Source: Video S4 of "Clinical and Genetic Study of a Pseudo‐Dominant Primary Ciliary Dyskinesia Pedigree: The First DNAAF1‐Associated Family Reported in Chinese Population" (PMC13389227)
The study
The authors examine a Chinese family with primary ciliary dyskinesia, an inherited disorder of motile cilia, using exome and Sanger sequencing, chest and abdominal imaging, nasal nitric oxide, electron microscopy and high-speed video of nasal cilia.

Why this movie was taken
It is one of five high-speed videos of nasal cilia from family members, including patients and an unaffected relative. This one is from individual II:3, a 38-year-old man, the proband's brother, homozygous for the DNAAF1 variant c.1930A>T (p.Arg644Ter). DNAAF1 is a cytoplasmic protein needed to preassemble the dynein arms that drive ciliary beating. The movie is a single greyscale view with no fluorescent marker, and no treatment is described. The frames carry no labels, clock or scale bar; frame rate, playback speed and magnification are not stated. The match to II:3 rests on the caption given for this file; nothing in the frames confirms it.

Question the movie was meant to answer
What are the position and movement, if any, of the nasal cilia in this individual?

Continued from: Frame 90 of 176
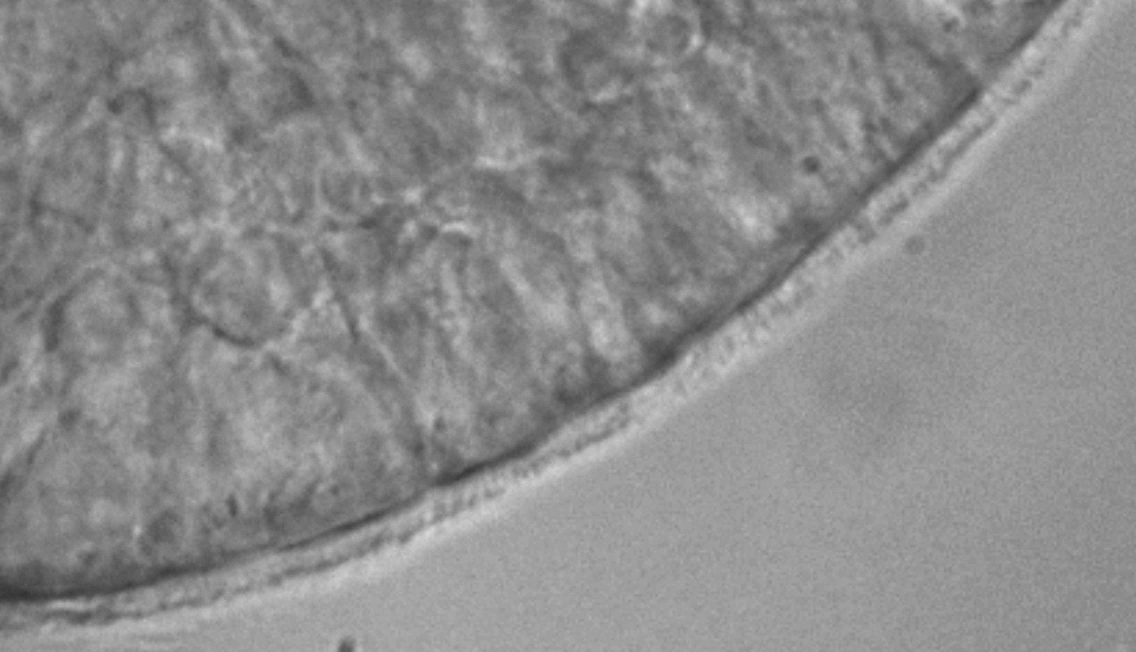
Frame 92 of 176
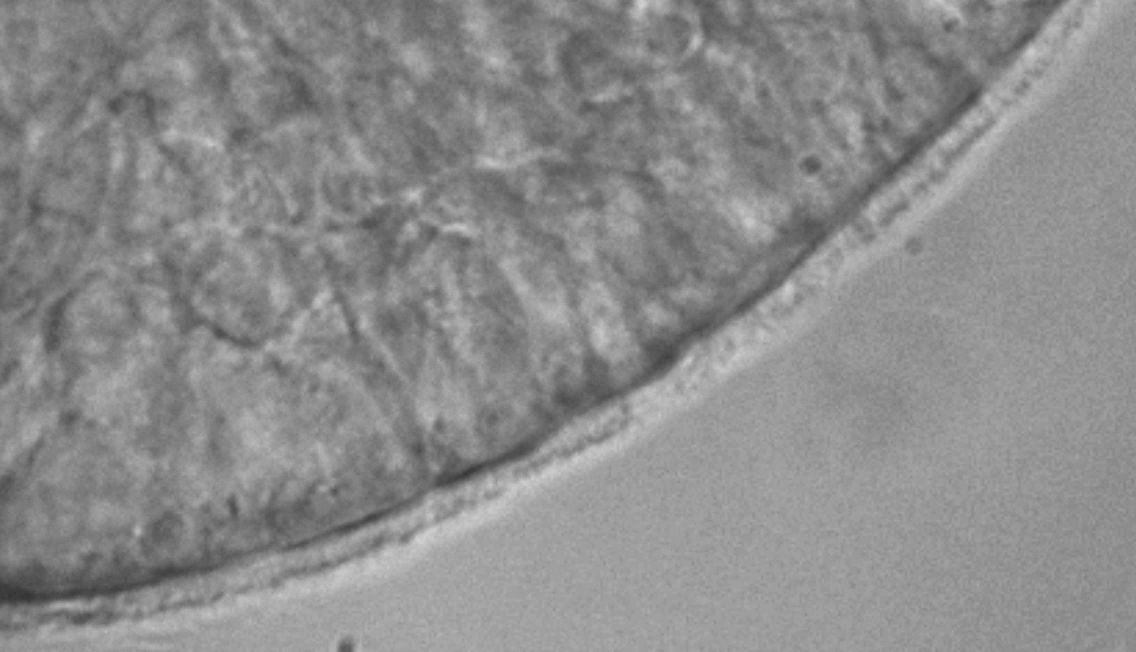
The cilia beside the dark clump slow toward the outer end of their swing, and the mid-edge patch moves back from one extreme of its stroke. Over three consecutive frames both changes are small, but they are larger than anything in the cells beneath or in the fringe farther from the clump, and they are what each rhythm would be expected to do at this point.

The span is too short to add much alone. It does show why brief looks at this layer can seem still: near the turn of a stroke, weakly powered cilia barely move for a few frames. The pattern remains one of mostly resting axonemes with a few cells retaining enough dynein for a shallow beat.

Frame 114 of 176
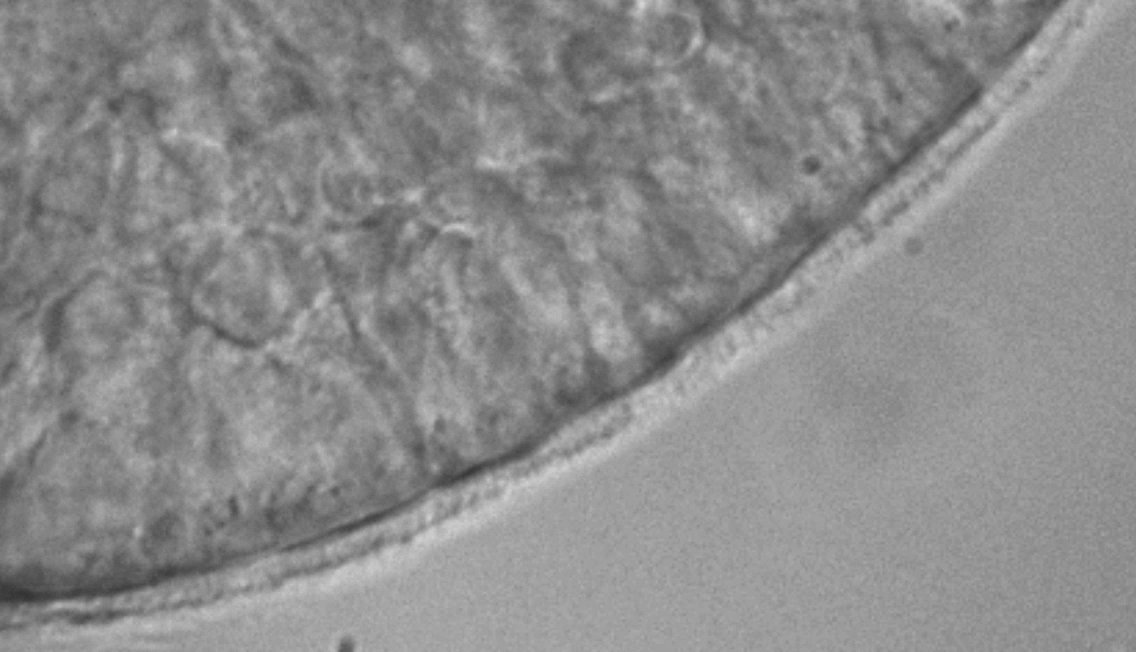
The cilia beside the dark clump keep beating over this longer stretch, making about one and a half cycles: in toward the cell, outward, and in again. The mid-edge patch completes about two cycles. Along the half of the edge farther from the clump the grains hold their places, and neither the small particle nor the faint shadow farther out is carried off.

The outward swing beside the clump takes about six frames and the return seven to nine. In healthy cilia, a fast, stiff power stroke and a slower, curled recovery stroke differ far more in shape, and that difference drives the flow. This nearly symmetrical, shallow sway would move little fluid even where it persists.

Inside the cells, slight changes in contrast could be organelles jostling or noise and say nothing about life. The beat itself does: these patches are alive and supplying ATP to their axonemes. Their weakness probably reflects too few dynein arms assembled with the help of DNAAF1.

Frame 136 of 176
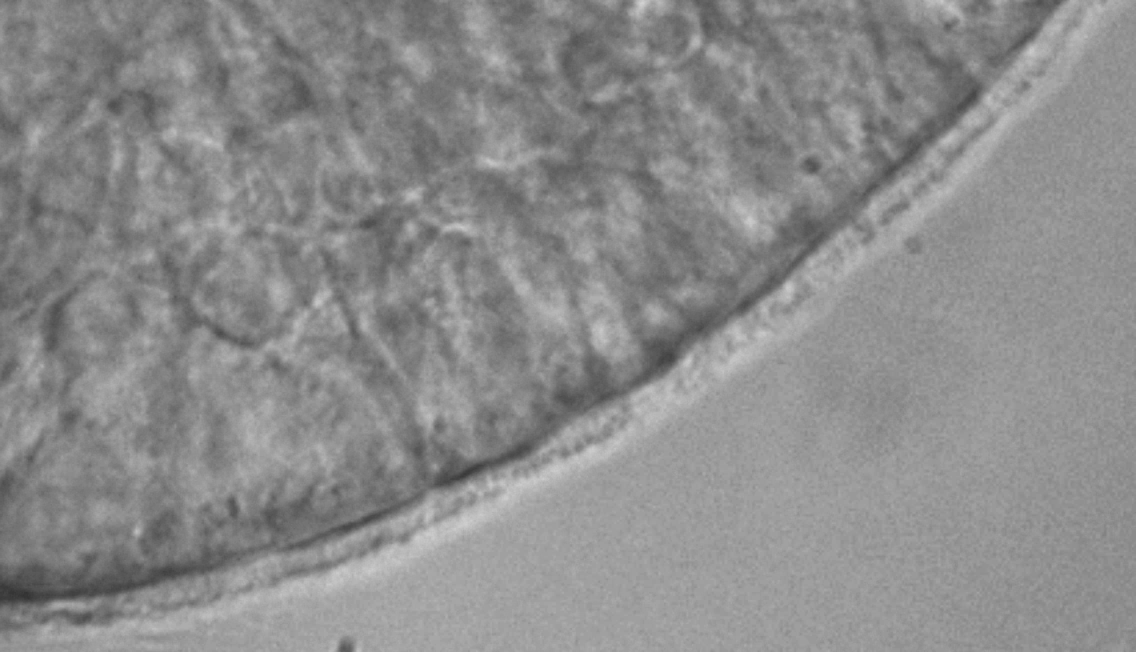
The cilia beside the dark clump beat on regularly, going through about one and a half cycles. The mid-edge patch is less steady: it keeps rocking, but one stroke is so shallow that it barely registers before a larger one follows. The half of the edge farther from the clump remains without a visible beat.

Variable strokes within one group suggest axonemes working near the limit of what their motors can drive, or neighbouring cilia slipping out of step so that their movements partly cancel. The unresolved shafts leave both open.

The small particle beside the fringe has kept its place from early in the movie, as does a darker one farther along the edge. Free particles would probably wander, so these are more likely held by mucus or glass, and they are weak evidence about flow. The cilia are the better evidence: a few patches have enough dynein to sway, and most of the layer does not visibly move.

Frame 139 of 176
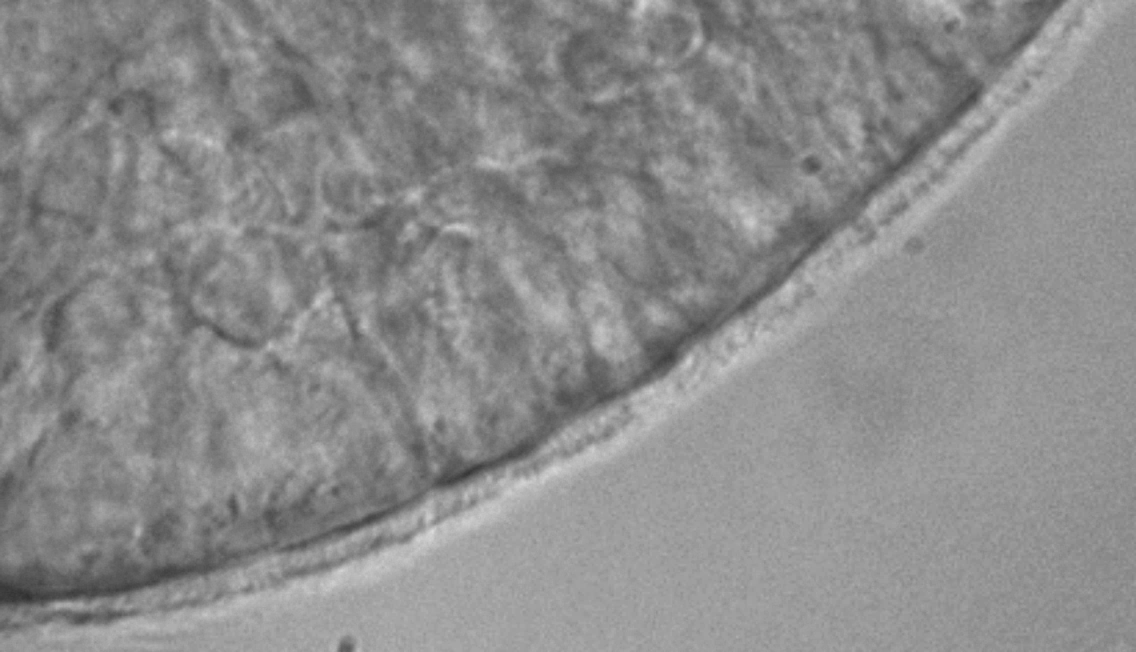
Four consecutive frames show the cilia beside the dark clump leaning in toward the cell surface, their grains joining into a dark line that runs on from the clump. The mid-edge patch moves away from one extreme of its stroke. The cell bodies change much less, and the fringe over the half of the edge farther from the clump keeps its pattern, so this is movement of cilia rather than focus.

The space between the apical border and the granular line probably holds the lower ciliary shafts. Beside the clump the displacement grows from there toward the tips, as it would in shafts anchored at the surface. In healthy airways, mucins tethered to cilia and microvilli also fill this zone and could add drag. A normal axoneme overcomes that load with its full set of dynein arms; one short of arms through failed DNAAF1-dependent assembly probably manages only this shallow sway.

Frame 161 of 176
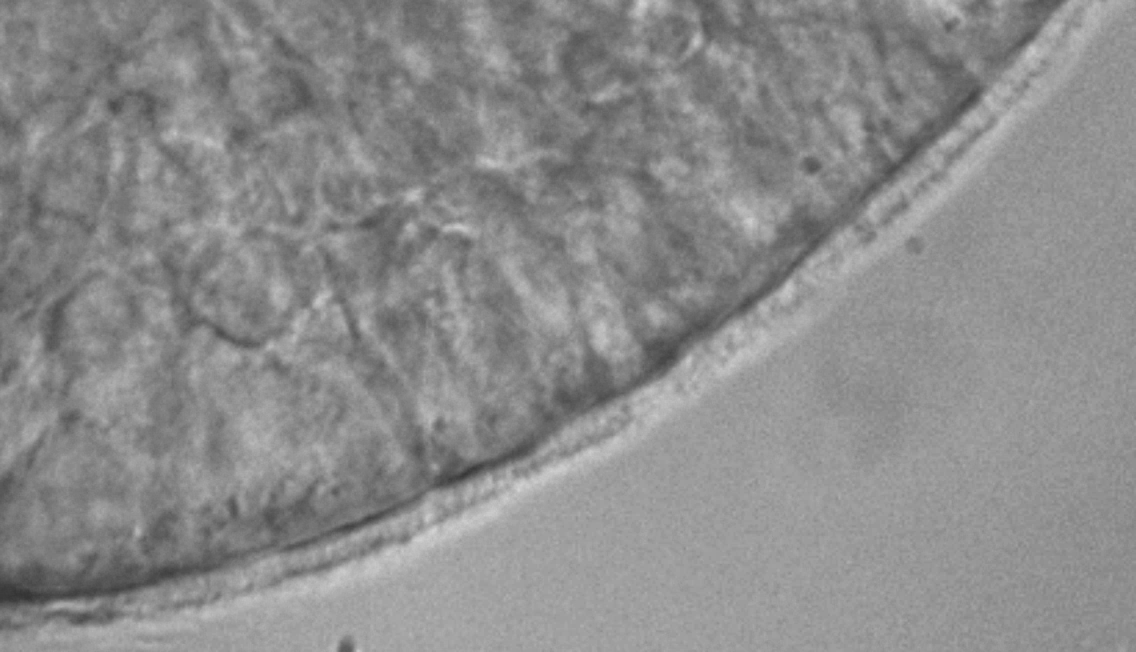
The cilia beside the dark clump make about one and a half more cycles, ending near the outer limit of their swing, and the mid-edge patch makes about two strokes, some of its larger ones. The half of the edge farther from the clump stays without a beat. The faint shadow in the fluid wavers but returns without drifting, so there is no slow transport.

A persistent beat makes dead cells an untenable explanation for these patches. Cooling could slow and weaken beating, but would hardly leave some groups moving beside others with no beat. A useful control lies in the same study: in the companion movie from the proband's unaffected husband, cilia sweep with much larger strokes, repeating about every five or six frames where the beat is clearest. If both movies were recorded and played at the same rate, which is not stated, the cilia here beat more slowly as well as more weakly, as expected of axonemes short of dynein.

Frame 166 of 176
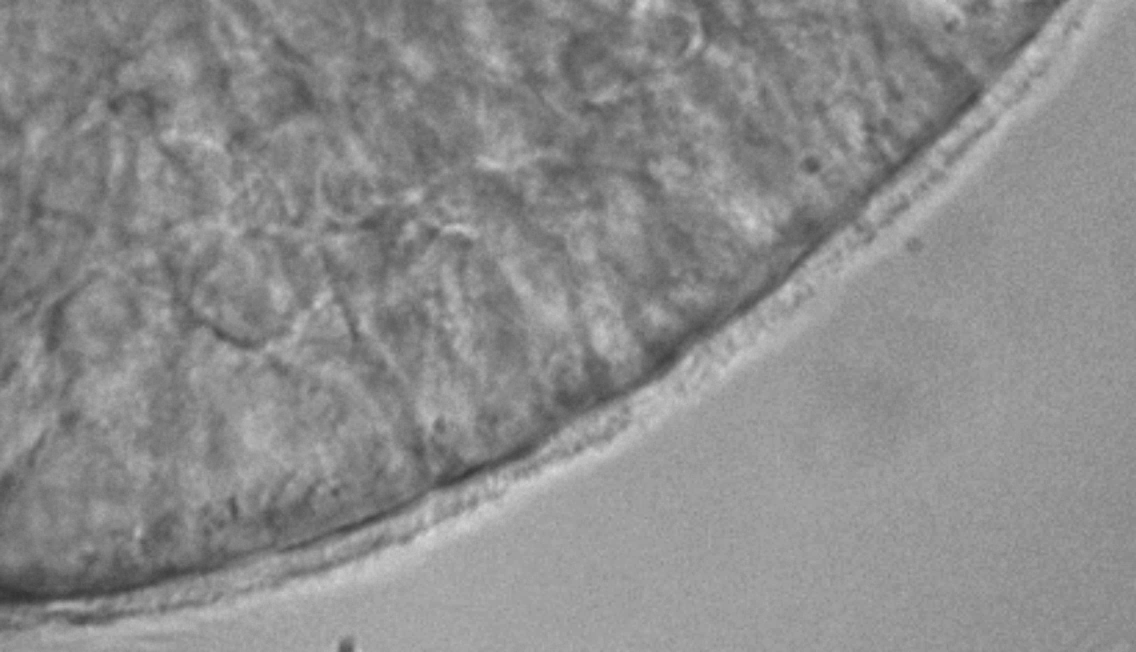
Six consecutive frames show almost the whole return stroke beside the dark clump. The cilia begin near their outer limit, with a bright gap next to the clump; the gap closes and the grains draw into a continuous dark line as the tips lean toward the cell and away from the clump. The mid-edge patch makes only a shallow stroke. Grains over the half of the edge farther from the clump keep their order, and the shadow in the fluid shows no net drift.

No wave passes from the moving patches into their still neighbours. In healthy epithelium, metachronal coordination arises because neighbouring cilia push on shared fluid; here most neighbours probably lack the motors to respond.

The pale outer rim may partly be a diffraction halo around the tissue edge, so the grains are the better guide to ciliary position. If they lie near the tips, the cilia could be shorter than the whole fringe suggests.

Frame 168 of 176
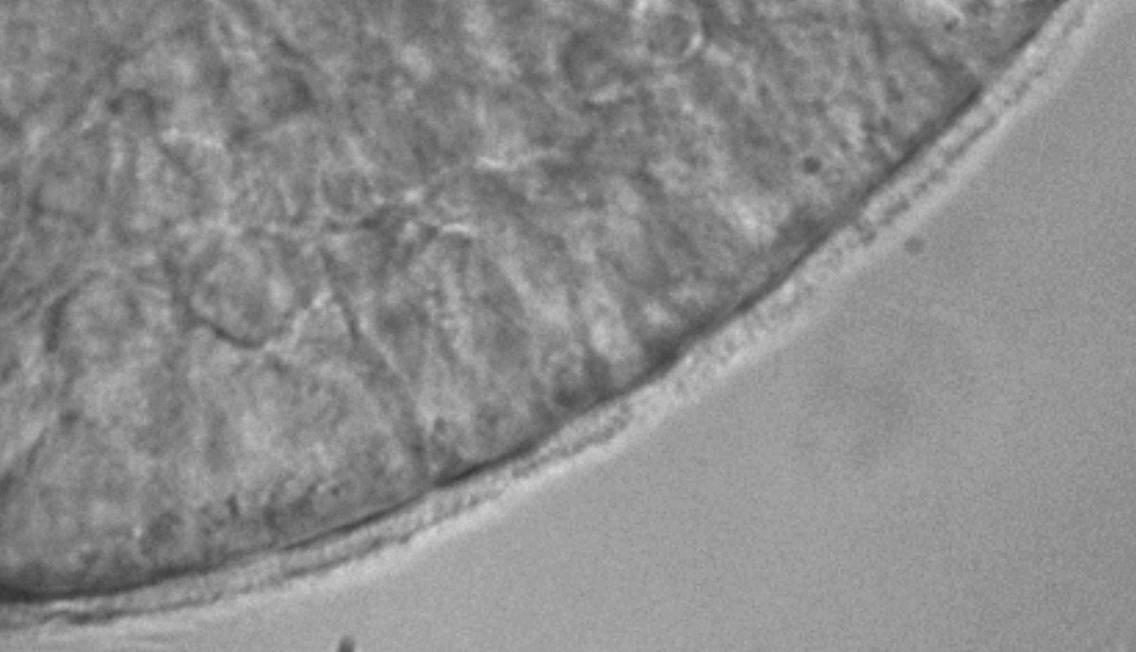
The cilia beside the dark clump are at the inner turn of their stroke: across three consecutive frames their dark line lengthens slightly and then holds. The mid-edge patch shifts a little in its own rhythm. Grains over the half of the edge farther from the clump stay in order above the same cells.

At the turn of a beat, dyneins on one side of the axoneme normally hand over to those on the other. That this reversal still happens in a few patches suggests that the switching machinery works there and that the number of working motors, rather than their control, is what is short. This is a guess, because the arms are not visible.

Electron microscopy could address it: cross-sections lacking most outer and inner arms, with a few retained, would support a failure of DNAAF1-dependent assembly, whereas intact arms would point toward another defect or handling damage in the still cells.

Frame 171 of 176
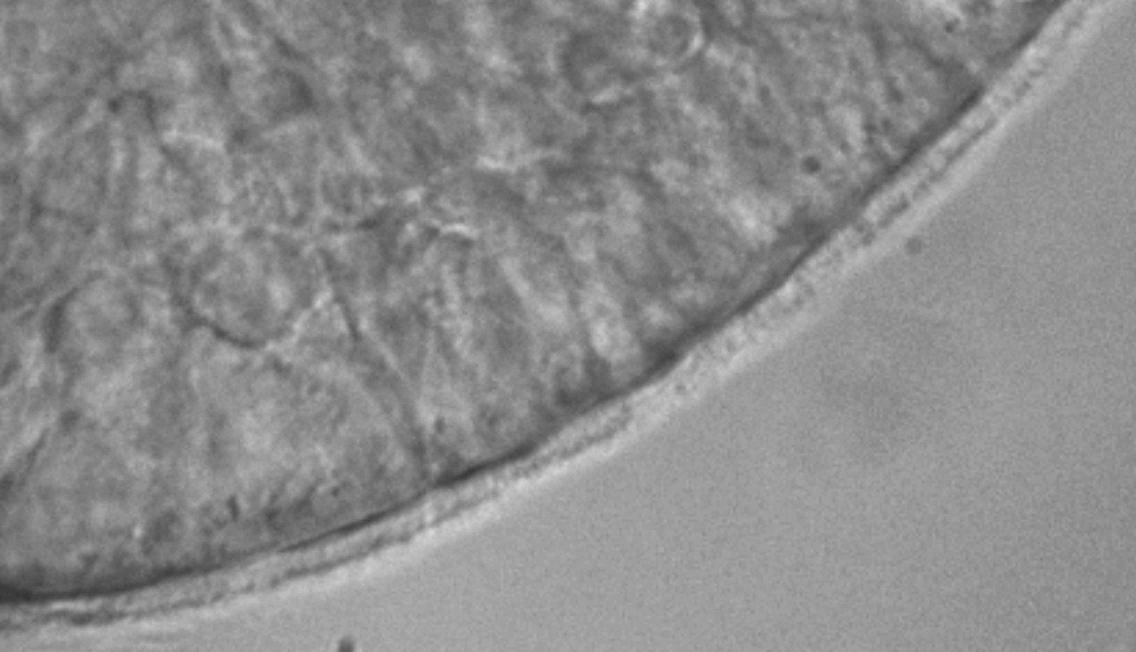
The cilia beside the dark clump swing outward again, the dark line of their grains breaking up over four consecutive frames, and the mid-edge patch passes one extreme of its stroke and starts back. In these patches the ciliary layer varies clearly more than the cell bodies or the surrounding fluid, as it should where shafts move while the cells stay still. Over the half of the edge farther from the clump, the layer varies little more than its surroundings, so any beating there must be below what can be seen.

That contrast within one strip of epithelium fits cilia built everywhere but powered in only a few places, still probably through failed DNAAF1-dependent dynein assembly. Cells damaged during sampling could account for some of the still stretches, but not for the weakness of the beat in the living ones, unless those were affected too.

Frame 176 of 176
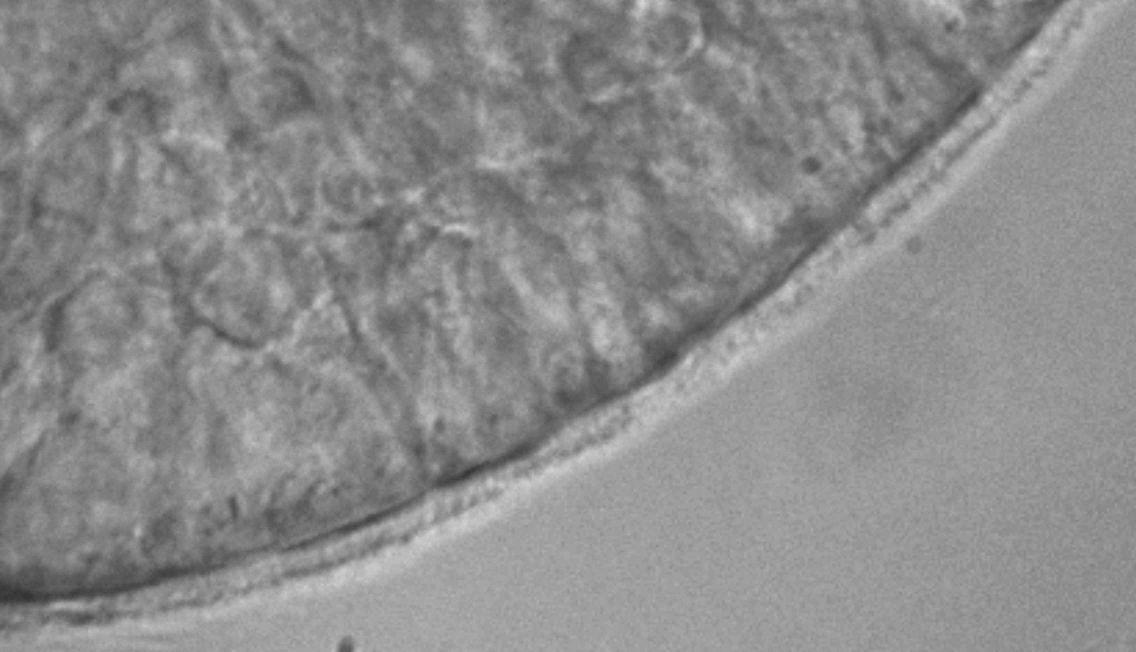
The ciliary layer ends the movie mostly at rest, with its two clearest patches still beating. Beside the dark clump the tips finish an outward swing and start back; the mid-edge patch reaches one extreme and reverses. Over the whole movie the first has kept a steady rhythm of about 13 strokes, one every 13 or 14 frames, and the second about 20 less even strokes. Some stretches near the mid-edge patch move more faintly, while the other half of the edge shows no clear, sustained beat.

On position, the probable ciliary layer lines the visible apical edge, but the angle of single cilia stays unreadable. On movement, residual beating is shallow, patchy and uncoordinated, with no sign that it moves fluid.

The underlying state is probably axonemes built and docked normally but largely left without the dynein arms that DNAAF1 helps preassemble, with enough motors in a few cells for a weak beat. In the airway this would leave mucus poorly cleared. That cause rests on the genotype; the movement shows only that those patches are alive and partly powered.

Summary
In healthy airway, outer and inner dynein arms slide axonemal doublets, bending cilia in coordinated strokes that clear mucus. DNAAF1 helps assemble those motors in the cytoplasm before they enter the cilium. Here, columnar cells bear a thin, fairly continuous fringe, probably the ciliary layer. Much of it shows no detectable beat, but patches move weakly throughout frames 1–176. Beside a dark clump in the fringe, the tips sway outward and back about every 13–14 frames, some 13 times; a mid-edge patch rocks about every 8–9 frames, less evenly. The excursion beside the clump is roughly a tenth or a little more of the fringe's depth. The apical border and cell bodies do not share the rhythm, and the patches differ in period, so focus, noise or vibration do not explain it. Nearby particles and a faint shadow show no transport, though these may be attached or outside the fluid. No clock or frame rate is given. Sustained beating means these patches are alive and some dynein works. The genotype makes largely failed dynein assembly the probable reason for the weakness.

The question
The movie answers this partly. On movement, the answer is clear: the cilia are mostly still, with residual, shallow, patchy beating. The best evidence is the swing beside the clump in consecutive frames 33–37 (outward) and 161–166 (return), and its regular repetition through the movie. Similar measurements pick up large, rapid strokes in the unaffected husband's movie, sluggish patches in individual II:2, and no comparable beating in the ciliary layer of III:1 or III:2. Very small movements in the quiet half of the edge remain possible. On position, the layer lies against the apical border, but individual shafts are unresolved, so their angle, length and number cannot be read. The movie does not show why most cilia are still.

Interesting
1. Two patches beat at different rates on one edge (about 13.5 and 8.5 frames per stroke), beside cells with no visible beat. Cells may differ in how many dynein arms they assemble, or in load or damage. Confidence is high in the movement, low in the cause. Imaging at a known frame rate, then staining the same cells for DNAH5 and DNALI1, could tell.

2. Some beating persists despite a homozygous stop at residue 644 of 725. A truncated DNAAF1 may keep some activity, or a little dynein may assemble without it; confidence is low. DNAAF1 immunoblotting and transcript analysis in cultured patient cells, and re-expression of the truncated protein in DNAAF1-null cells, would separate these.

3. The strongest beat lies next to a dark clump in the fringe (frames 33–37). The clump may be mucus that loads the cilia, or matted cilia moving at their free edge. Confidence is high in the association, low in its meaning. Gentle washing and mucolytic treatment would show whether still neighbours are restrained or unpowered.

